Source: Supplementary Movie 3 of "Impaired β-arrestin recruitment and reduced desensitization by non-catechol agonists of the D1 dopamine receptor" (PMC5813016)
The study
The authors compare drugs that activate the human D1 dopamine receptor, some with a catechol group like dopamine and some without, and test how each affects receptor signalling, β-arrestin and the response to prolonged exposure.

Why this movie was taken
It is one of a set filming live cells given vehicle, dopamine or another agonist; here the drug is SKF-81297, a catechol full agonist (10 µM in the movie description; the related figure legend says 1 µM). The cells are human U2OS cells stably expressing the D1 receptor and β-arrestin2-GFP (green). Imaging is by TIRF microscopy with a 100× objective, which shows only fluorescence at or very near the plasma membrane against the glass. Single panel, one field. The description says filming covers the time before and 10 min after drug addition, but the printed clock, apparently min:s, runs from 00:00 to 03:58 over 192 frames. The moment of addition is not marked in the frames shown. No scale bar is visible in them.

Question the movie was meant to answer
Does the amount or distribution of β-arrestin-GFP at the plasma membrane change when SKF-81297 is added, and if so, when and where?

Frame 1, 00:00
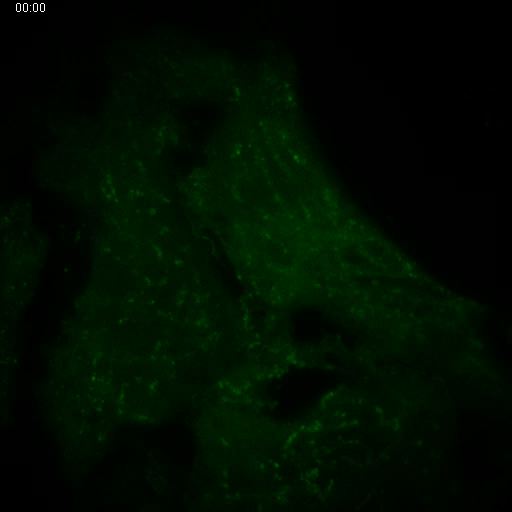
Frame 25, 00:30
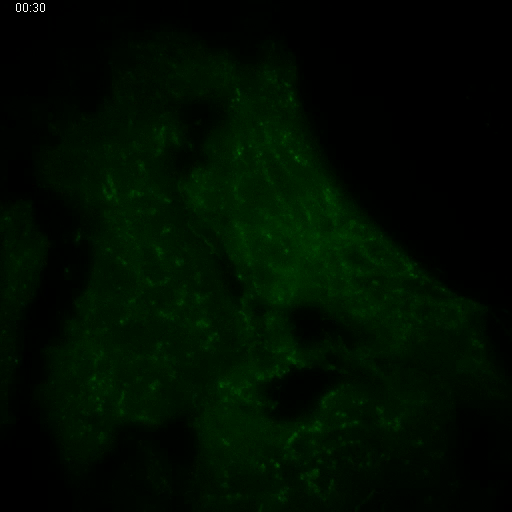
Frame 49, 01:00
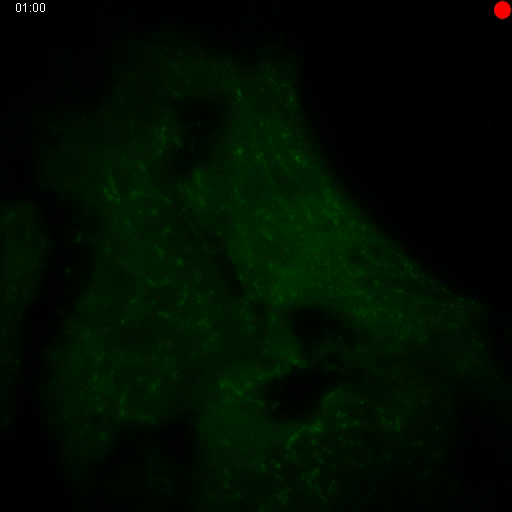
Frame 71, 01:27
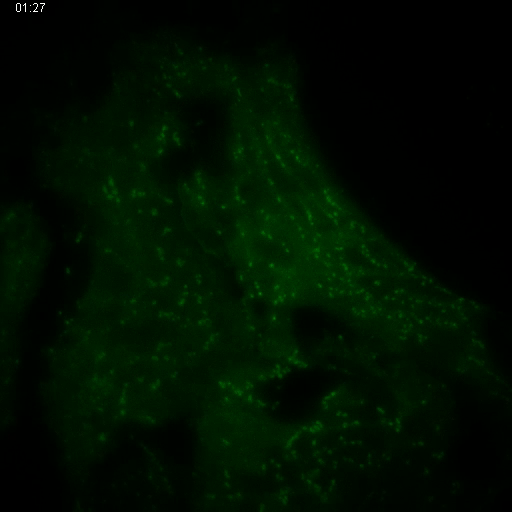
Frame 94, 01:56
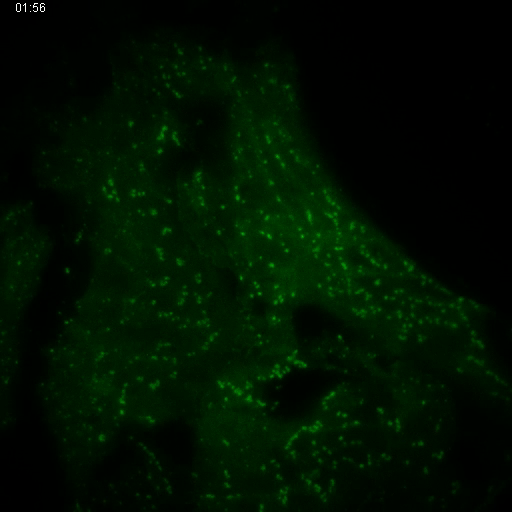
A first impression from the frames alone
Arrestin loads onto sites it already marked faintly before agonist, and the brightest final puncta are mostly those old sites. Seen: many spots that are dim in the first minute stay in place, brighten after the marker dot and are still there at the end. The notes put nearly nine in ten of the brightest final puncta on pre-marked sites, against about one in five of the dimmest. Known: U2OS cells have long-lived flat clathrin lattices as well as short-lived pits (PMC10225744). Inference: the cells may hold two classes of arrestin docking site, prebuilt platforms that set where the large response occurs and small pits recruited afresh. Arrestin present before drug could reflect basal D1 activity, overexpression or arrestin's own affinity for clathrin/AP2. A bias remains, because the largest or closest membrane sites would be easiest to see both before and after drug.

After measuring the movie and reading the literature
Arrestin fills spots faintly marked before drug
In the two films of cells given a strong D1 drug, most of the brightest arrestin clusters at the end (46 of 56, and 45 of 52) sit on spots where a little arrestin was already visible before the drug, and those spots usually gain more than unmarked ones.

What is missing comes first. Nothing in these movies labels clathrin or receptor, and no inverse agonist, arrestin mutant or membrane-only GFP was filmed, so mechanism is untested. My tests for two classes and for unbiased onset crashed.

What is seen is that arrestin does not settle at random on the membrane. Before the marker dot (frames 49-65), 419 faint, stable spots are present; the pattern at the start and end of that minute correlates at 0.91. At the end, 46 of the 56 brightest puncta lie on them, against about one in five of the dimmest fifth and under a tenth for shifted positions. With dopamine it is 45 of 52.

Overlap alone says little about the drug, because spots in vehicle (0.80) and PF-6142 (0.90) also stay where they are. The drug-specific part is the gain. Sites with more arrestin beforehand gain more in 2 of 2 full-agonist fields (rho +0.48 and +0.44; +0.29 and +0.36 after controls), whereas the relation is negative in 2 of 2 controls (-0.62 vehicle, -0.18 PF-6142). Membrane proximity alone is a poor account: the strongest marks go from 1.75 to 3.50 times their surround while the surround barely changes.

Several results limit the story. Half the faintest marks and a quarter of the stronger ones do not double here, and about half of all marks do not with dopamine. Fold gain peaks at middling marks. Marked spots are steadier (98% vs 41% retained), but this also holds in vehicle and PF-6142, so it describes long-lived sites, not drug action. Their apparent earlier filling is biased by choosing spots at the end. Baseline strength is a continuum, so one size series fits as well as two classes.

The best explanation is loading of pre-existing coated structures, larger and longer-lived ones taking most. Flat lattices are plausible because U2OS cells carry many, but the paper itself says only 'presumptive' pits.

The paper counts puncta above threshold and its 0 min panel is nearly blank, so the marks go undescribed in what I read; Fig. 4 was not opened. The nearest opened paper states that arrestin clusters activated receptors into preexisting pits, and a GPCR entering plaques is published. What remains is the site-by-site forecast from resting arrestin to gain, in one field per drug. Two likely precedents could not be opened. I score it a new case of a known kind. The deciding test is labelled AP2 with and without D1 receptor.

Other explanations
1. One continuous size series: a bigger coat binds more arrestin before and after and lasts longer. Fits the graded, saturating relation and continuous histogram. Not excluded; about 60-65%. A rival to 'two classes', not to pre-marking.
2. Detection and regression bias: static strong spots are seen twice. For: vehicle overlap is nearly as high (0.80 in the brightest tenth). Against as sole cause: increment rho -0.62 in vehicle, +0.48 and +0.44 with agonist. 7% as sole cause.
3. Membrane proximity or thickness. Against: centre/surround goes from 1.75 to 3.50 at the strongest marks while the surround goes from 23 to 28; proximity alone scales both. Not tested with a membrane-only GFP; it may inflate the relation, since controlled correlations are lower. 8% as main cause.
4. Source of the resting mark: basal D1 activity, overexpression, or arrestin's own clathrin/AP2 affinity. Cannot be separated here.
5. Adhesion- or actin-linked structures. Some PF-6142 cells show rows of spots; flat lattices associate with adhesions. About 10%.
6. Video compression carrying spots forward. The pattern spans apparent key frames and new spots appear. Under 2%.

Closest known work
NEAREST OPENED: PMC3470869. It states that arrestin promotes clustering of activated receptors into preexisting coated pits, citing Santini et al. 2002, and shows this for the mu-opioid receptor. Same: agonist-driven cargo goes to prebuilt sites. Left as new: ranking sites by resting arrestin signal and relating that to later gain, for D1, without a clathrin label.
PMC5511353 (opened): activated LPA1 receptor is recruited to plaques and pits. Differs: receptor not arrestin; LPA dissolves plaques, whereas marked sites here persist about 3 min.
PMC10225744 (opened): abundant long-lived flat lattices in U2OS; no GPCR/arrestin passage returned.
PMC9681205 (opened): arrestin associates with pits after binding GPCR; no resting-site analysis in passages read.
PMC4227836 (opened): CB1 and arrestin dwell times in pits; no pre-marking in passages read.
PMC2731173 (not opened, abstract): pits versus plaques.
Not available: Santini et al. 2002 and Grove et al. 2014, ids tried from memory. Either could already contain this, so novelty is uncertain.

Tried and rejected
Chance overlap: rejected by shifted positions. Overlap as evidence of drug action: rejected, as vehicle and PF-6142 overlap equally well. Steadiness as a drug-induced property: rejected, present in vehicle and PF-6142. Earlier filling: not established, end-selection bias, bias-free test crashed. Two classes: not shown, mixture test crashed, histogram continuous. Confounding by background, local signal and position: weakens but does not remove the relation. Pre-drug steadiness as predictor: untestable in the main movie (7 unsteady marks; in the faintest class they ended brighter, 11.7 vs 8.1, against the idea); in dopamine unsteady marks ended dimmer (3.6, n=10, vs 22.3, n=79, middle class).

